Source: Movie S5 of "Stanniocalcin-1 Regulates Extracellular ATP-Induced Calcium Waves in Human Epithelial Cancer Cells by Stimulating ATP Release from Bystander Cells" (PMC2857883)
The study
The authors mechanically injure confluent monolayers of human epithelial cancer cells, film intracellular calcium, and test what STC1 and extracellular ATP do in the response.

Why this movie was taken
It is the STC1-blocking condition. Cells (A549 lung epithelial cells according to the text; the caption does not name the line) were loaded with the calcium dye Fluo-4 (green, brighter when calcium rises) and incubated for about 30 min with a polyclonal anti-STC1 antibody (1 µg/mL). A linear scratch is made by hand with a bent pipette tip during the recording. Single panel; the isotype-antibody control is not in this file. Images were taken at 2 frames/s, with playback stated as 10 times real speed; no clock is printed. The caption says 40× magnification, the methods a 4× objective. A scale bar is drawn at the lower right, but its value is not legible.

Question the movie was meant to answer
With STC1 blocked, does calcium change in the cells around a scratch, and if so where, how far and for how long?

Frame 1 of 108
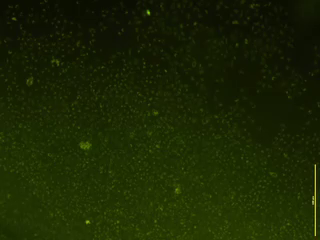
These epithelial cells are sitting at resting calcium: most are faint Fluo-4 specks, and none stand out as a group as a wounded edge would. The thousands of cells in view fit the 4× objective better than 40×. The sheet is packed in most of the field but sparser toward one side, where there is an irregular cell-poor gap. It has no straight scratch-like border, so it is probably a pre-existing bare patch. The few bright clumps and single cells are probably piled-up, rounded or damaged cells holding more dye or calcium. The smooth background gradient also spans cell-free areas, so it reflects illumination or free dye, and each cell is best compared with itself later.

At rest, pumps in the plasma membrane and endoplasmic reticulum keep cytosolic calcium near 100 nM. In other epithelia, torn cells admit calcium and spill ATP; ATP activates P2Y receptors on intact neighbours, and phospholipase C then makes IP3, which releases stored calcium. Gap junctions can also relay the signal. The scratch will test whether this response survives when antibody binds secreted STC1. How STC1 might act on it, through ATP release, receptors or calcium handling, cannot be judged from this baseline.

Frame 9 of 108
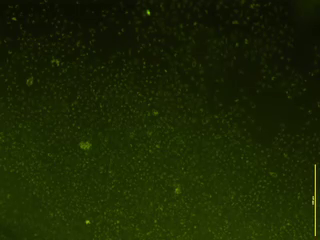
The epithelial sheet is still at resting calcium and has not been scratched: Fluo-4 stays steady cell by cell, and no front, cluster or single cell visibly flashes. If each movie frame is one acquired image, this covers about 4 s. That is long enough to catch the rapid rise of an ATP- or IP3-driven calcium spike, but too short to rule out slow, infrequent oscillations, and small changes in such faint cells could be missed.

The steadiness gives a usable pre-wound baseline, with no sign that the cells are firing spontaneously after about 30 min with anti-STC1. It says nothing yet about whether the antibody alters the wound response. The bright clumps and single cells also hold constant, which favours the earlier reading of piled-up, dye-rich or damaged cells over healthy cells caught in a brief transient. The cell-poor patch keeps its outline, and its neighbours stay quiet, as expected for a pre-existing gap.

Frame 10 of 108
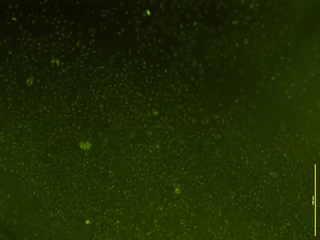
The epithelial cells still appear to be at resting calcium, and the sheet shows no tear. A diffuse glow has spread over the side with the cell-poor patch, but it is at least as strong in the bare gap as over the cells. The individual Fluo-4 specks there keep their places and become harder to pick out, whereas a calcium rise would make the cell bodies stand out from the gap.

The glow is probably the pipette tip entering the light path and scattering or reflecting light; nothing in the preceding 4 s announced it. In about 0.5 s, diffusion carries ATP or leaked dye only tens of micrometres, far less than this spread. Liquid stirred by the tip could move farther, but no cells are seen responding. Small calcium changes under the haze could be missed, so cells on this side cannot be judged by raw brightness until it clears. The effect of anti-STC1 remains untested.

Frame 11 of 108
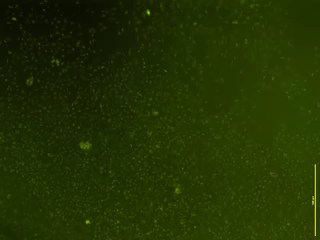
The epithelial cells are probably still at resting calcium, and the sheet remains untorn. The diffuse glow now extends across most of the cell-poor side and toward the middle of the sheet. It fills the bare gap, where there is almost no cytoplasm to report calcium, about as strongly as the cell-covered areas. The same Fluo-4-loaded cells around the gap keep their positions and lose contrast, the opposite of what a rise in cytosolic calcium would do.

Speed also argues against a calcium wave: the glow's edge advanced by tens of cell widths in about 0.5 s, whereas in other epithelia such waves, by gap junctions or diffusing ATP, usually cross one to a few cells per second. Light scattered by the approaching tip remains the likeliest cause. Cells beyond the haze stay steady, so there is still no wound response for anti-STC1 to alter, although weak responses beneath it could be hidden.

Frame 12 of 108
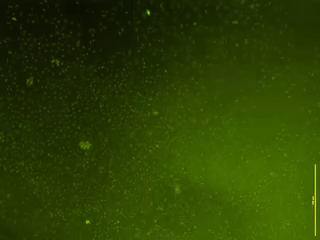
The epithelial cells still show no resolvable calcium response, and the sheet is not visibly torn. The glow has strengthened sharply in about 0.5 s and now covers dense cells beyond the bare gap, but it has risen just as much over the gap itself, which has almost no cytoplasm to report calcium. It is also smooth between cells, and the Fluo-4-loaded cells within it keep their places and lose contrast, whereas a calcium rise should make individual cell bodies stand out.

The glow has also faded slightly over the upper sheet while building nearer the scale bar. Cells usually need several seconds or more to pump calcium back down after a spike, so such a quick shift fits a moving light-scattering object better. The pipette tip is probably descending, and the vague darker wedge inside the glow may be its shadow. Contact cannot be confirmed, early responses could be masked, and anti-STC1 remains untested.

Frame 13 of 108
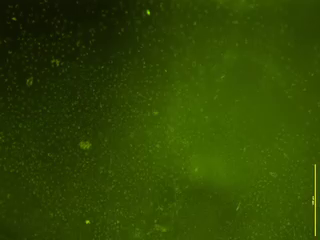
The epithelial cells still show no resolvable calcium rise, but the sheet may now be meeting its first mechanical disturbance. Short bright streaks appear where none stood out before, one among the cells near the scale bar and others by the bare gap. A soft clump in the lower middle of the sheet is gone, while a similar one appears nearer the bottom edge. Probably these are loose or torn cells, or debris, swept by the tip or the liquid it pushes, blurred by motion; a single frame cannot prove that the same clump moved.

Most Fluo-4-loaded cells around them keep their places, and no cut edge is visible, so a scratch is not confirmed. The glow has partly withdrawn from the scale-bar side, holds steady over the bare gap and strengthens over the upper sheet within about 0.5 s, as a moving tip would produce. Cells far from it remain steady. If contact has just occurred, it is too early to judge neighbour signalling or the anti-STC1 effect.

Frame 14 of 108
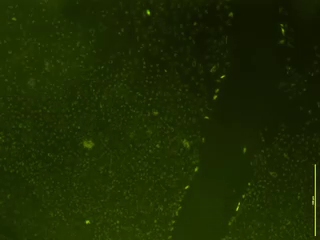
The epithelial sheet has now been cut, and cells along both wound margins show high Fluo-4 signal. A straight, cell-free lane crosses the sheet, although the earlier bare gap probably contributes to its upper part. The streaks in frame 13 match cells now lining these margins, so I was probably wrong to call them swept cells or debris: the cut had likely been made by then. Several of these cells are brighter than half a second ago even though the haze over them has lifted, which favours a real calcium rise.

The signal is patchy and confined to roughly the first row of cells. Calcium entering through torn membranes or stretch-opened channels is the likely cause, and blocking STC1 has not abolished this immediate response. Cells farther back show no clear wave, but it is too early to judge spread. Some cell clumps have shifted or blurred, suggesting that liquid stirred by the tip is moving loose material; it could also carry released ATP.

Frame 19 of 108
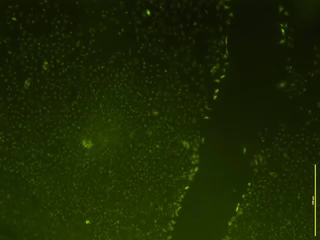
The cells along the wound margins are recruiting their neighbours into the calcium response. Over about 2.5 s, Fluo-4 rises in cells that were dim at the cut, so the scattered bright cells become a nearly continuous band, most clearly along the lower part of the larger sheet's edge. The band is now roughly one to three cells deep, and the cells that lit first are brighter still, so recovery has not begun.

This stepwise recruitment suits a short-range signal, probably ATP from torn cells acting on P2Y receptors or IP3 passing through gap junctions, although delayed calcium entry into stretched cells could contribute. Anti-STC1 has therefore not prevented early local spread; whether it limits its reach needs later frames and the control.

Deeper cells show no wave. A new haze near the large clump is diffuse, without brightening of individual cells, so it is probably optical. Two clumps far from the cut now sit slightly displaced or turned while the flat cells around them keep their places, which fits liquid flow from the scratch nudging loosely attached cells; that flow alone has not made their neighbours flash.

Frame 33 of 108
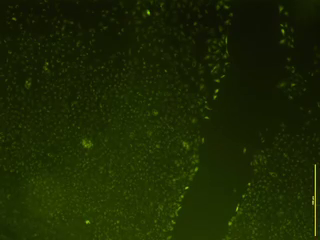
The calcium response is moving deeper into the sheet, row by row. Over about 7 s, Fluo-4 brightens in previously dim cells behind the upper part of the larger sheet's margin, making a patch roughly three or four cells deep. Cells next to the edge light first and those at the back of the patch several seconds later. The lower margin and the opposite margin recruit cells too, some beside the old gap.

This delayed, ordered spread into intact-looking cells favours a travelling neighbour signal, probably diffusing ATP or IP3 through gap junctions, over stretch at the moment of cutting, which should act on all of them at once. Anti-STC1 therefore permits neighbour signalling; only the control can show whether it shortens or slows it.

Edge cells stay bright, but some of the early responders just behind them are already dimmer, so calcium removal has probably begun there. Cells farthest from the cut look crisper toward the upper corner, without a travelling front, so a distant response is unproven. The drifting haze crosses deep cells without lighting them individually, supporting an optical origin.

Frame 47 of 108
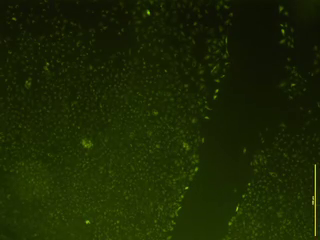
The calcium response is still spreading, as a slow, patchy wave, while its first neighbours begin to recover. Over about 7 s, scattered cells well behind the early patch raise their Fluo-4, reaching roughly five to eight cells from the upper margin and about as far into the lower opposite sheet. Fewer cells join behind the larger sheet's lower margin. The newly lit cells are fainter than the edge cells, and many around them do not respond.

Onset keeps getting later with distance, at about a third of a cell per second in the larger sheet. A few responders lie across bare ground at the old gap, which gap junctions could not easily bridge, so a diffusing messenger such as ATP is likely; dilution would explain why recruitment is faint and sparse. In breast cancer cells, scratch-evoked spread needs extracellular ATP and P2Y2 receptors (PMC5982755).

About 17 s after the cut, edge cells stay bright, whereas neighbours in the second to fourth rows have started to dim, as pumps clear released calcium. Deep cells around the large clump remain steady. Anti-STC1 thus leaves a slow, incomplete wave, but its effect on reach requires the isotype control.

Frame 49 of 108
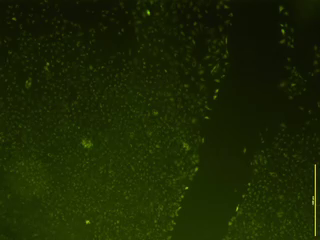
The calcium response shows no reliable change over this second. The same cells along both wound margins and in the patch behind the upper margin still hold raised Fluo-4. Several cells deeper in the upper sheet and across the old gap, already rising, stand out more clearly, which continues the slow outward recruitment; but the whole picture is refreshed at once here by the video compression, so the exact second at which they rose, and the slight dimming elsewhere, cannot be trusted.

Cells around the big clump, deep in the sheet, lose a little contrast together in this refresh and keep their places. A delayed calcium wave would instead light individual cell bodies in order of distance, so these cells probably remain unstimulated.

Persistence at the edge about 18 s after the cut fits calcium entry or continued store release nearly balancing the pumps, though one second is too short to measure a decay. With STC1 blocked, the edge signal is sustained while a sparse response reaches farther back.

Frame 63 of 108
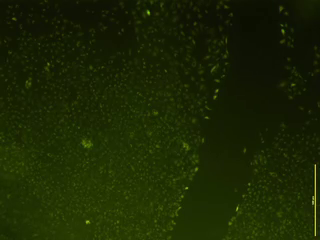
The calcium wave is still creeping outward while the neighbours it lit first recover. Over about 7 s, more scattered cells brighten about five to nine rows from the cut, in the upper part of the larger sheet and in the lower opposite sheet, and the cells across the old gap hold their rise. Behind the larger sheet's lower margin, almost no new cells join.

In the rows just behind the larger sheet's margin, more than half of the early responders have now lost over half of their peak Fluo-4 rise. The edge row fades much less. Cells far from the wound lose only a few per cent, so bleaching explains little of this. The split suggests two calcium sources: neighbours probably released stored calcium and are pumping it back, whereas edge cells still admit it from outside. In breast cancer cells, the spread likewise depended on internal stores and the long edge signal on external calcium (PMC5982755).

About 25 s after the cut, cells around the large clump still do not flash. With STC1 blocked, the response is slow and sparse at its front and prolonged at the edge; its normal reach and duration need the control.

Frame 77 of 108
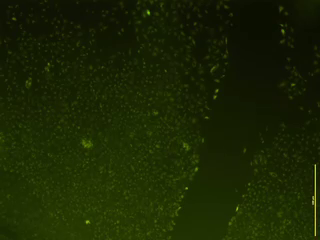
The first-recruited neighbours continue to recover calcium, and the wave is close to stalling. About 32 s after the cut, Fluo-4 has fallen further in the patch behind the upper margin and in the second to fourth rows along both margins, by roughly a fifth over these 7 s. Unstimulated cells far away lose only about a twentieth, so bleaching cannot account for it. Edge cells fade less and remain the brightest.

In the upper sheet, a few more cells brighten at the far fringe, while the cells lit last, five to nine rows back, stay raised. The signal has therefore moved outward: inner neighbours are falling as outer ones hold. That pattern fits a messenger pulse, probably ATP, passing through the sheet and being diluted and degraded, with each cell's stores releasing calcium and pumps then clearing it.

No early responder clearly fires a second spike, so there is no sign of oscillation. Far from the cut, the diffuse haze drifts out of the sheet's far side, and the cells it uncovers keep their places without flashing. With STC1 blocked, the response is limited in reach but extends well beyond the edge cells.

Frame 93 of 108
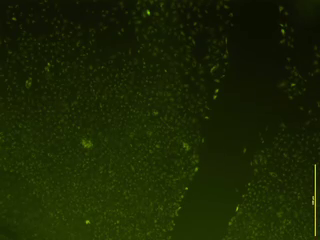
The calcium response changes little over these 8 s: the edge cells stay bright, the cells lit late in the upper sheet hold or gain slightly, and very few new cells join. The rows just behind the larger sheet's margin remain mostly recovered, with about three quarters of those responders now below half of their peak rise. Their further decline here is slight, but the compressed video updates faint cells only now and then, so a slow fall could be hidden.

About 40 s after the cut, the edge cells still retain dye, so most are probably resealed or only stretched; a cell left wide open should have lost much of its Fluo-4. Continued entry through store-operated or stretch-activated channels is therefore likelier than persistent tears. Fluo-4 also nears saturation at high calcium, so a partial fall could be hidden.

Cells around the large clump deep in the sheet hold their places and do not flash, so no wave has crossed the whole sheet. With STC1 blocked, the edge signal is prolonged and the neighbour signal transient, but without the isotype control neither feature can be assigned to the antibody.

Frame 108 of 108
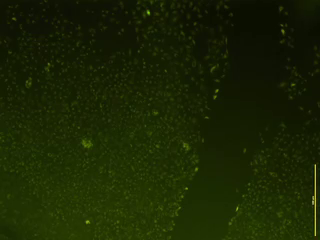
The recruited cells end the recording split by position. Edge cells still hold, on average, somewhat over half of their peak Fluo-4 rise 47 s after the cut. In the larger sheet, most neighbours a few rows back have largely returned toward rest, and over these last 7 s they fall by a further fifth or so, while unstimulated cells deep in the sheet fade only a few per cent. Cells lit late, farther back in the upper sheet and in the lower opposite sheet, are still raised, so their recovery is not captured.

With STC1 blocked, the scratch therefore evokes a sustained rise at the edge, a transient rise in the next few rows and a slow, sparse response several rows beyond. Continued calcium entry at the edge, with a diffusing ATP or IP3 signal releasing stores in the neighbours, remains the likeliest explanation, although edge cells that rounded up could also look brighter because their dye lies in a thicker cell body.

The margins have not advanced, as expected when crawling takes hours. Whether anti-STC1 limited the spread or changed the recovery still depends on the isotype control.

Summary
Resting epithelial cells keep cytosolic calcium low. Injury raises it by entry through damaged membranes or stretch-activated channels, and neighbours can be recruited by released ATP or by IP3 through gap junctions. With anti-STC1 present, cells stayed quiet for about 6 s (frames 1–12). The pipette removed a strip of cells at about 6 s, and by 6.5 s (frame 14) scattered margin cells showed high Fluo-4. By 9 s (frame 19) these formed a band one to three cells deep, and by 16 s (frame 33) a patch three or four cells deep behind the upper margin.

The spread did not stop there. A slow, sparse wave went on recruiting cells at about a third of a cell per second in the larger sheet, reaching seven to nine rows by about 30 s (frame 63), with a few later, fainter cells beyond. Onset grows later with distance, and cells far behind the lower margin show almost no change, so refocusing does not explain it. Meanwhile the inner neighbours recovered: most of those a few rows back in the larger sheet had lost over half of their rise by the end (53.5 s), while edge cells kept somewhat over half and late outer cells were still raised. Bleaching in distant cells was only about a tenth.

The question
Yes: with anti-STC1 present, calcium still rises around the scratch. It appears first in edge cells on both sides (frames 14–19), then row by row behind them (frame 33), then in scattered cells up to seven to nine rows back in the upper sheet and the lower opposite sheet (frames 47–63). No front crosses the whole sheet. The rise outlasts the recording (at least 47 s) at the edge and is transient in the next few rows; in the outermost cells its end is not recorded.

Distance in micrometres is unavailable because the scale bar is illegible. In the authors' untreated A549 movie (S1), a denser band of cells responds and the wave reaches the same apparent depth sooner, about 7 s rather than 12–16 s for the fifth to seventh row. That is the direction expected if STC1 supports the wave, but it is one recording of each, with uncontrolled scratches, dye and density. Whether STC1 shapes the response needs the isotype control, repeats and proof that the antibody neutralised STC1.

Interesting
1. Cells beyond the old bare gap brighten between frames 33 and 63, although bare ground seems to separate them from the cut. A diffusible messenger such as ATP could reach them without gap junctions; in breast cancer cells, calcium signals cross gaps of 40–60 µm, and spread after a scratch is blocked by apyrase or a P2Y2 antagonist (PMC5982755). Fairly sure of the rise; thin, unseen processes could still connect cells. Test with apyrase or P2Y blockers against a gap-junction blocker, with membrane labelling.

2. Edge and neighbour cells behave differently: the edge stays high while the rows just behind it in the larger sheet fall back. External calcium entry at the edge and store release in neighbours would explain this, as found in breast cancer cells (PMC5982755). The split is clear, its cause inferred. Test with calcium-free medium against thapsigargin.

3. In the larger sheet, the response reaches deeper above than behind the lower margin. Density alone is a poor explanation, because the dense lower opposite sheet responds almost as far as the sparse upper sheet. Local injury, ATP released or liquid flow may differ. The difference is fairly clear, its cause unknown. Test standardised scratches at several densities, with and without ectonucleotidase inhibitors.

4. Clumps far from the cut shift as the scratch is made and one keeps creeping afterwards, yet nearby cells do not flash, suggesting that liquid flow alone was a weak stimulus. Moderately sure; test by moving a tip above an uncut sheet.

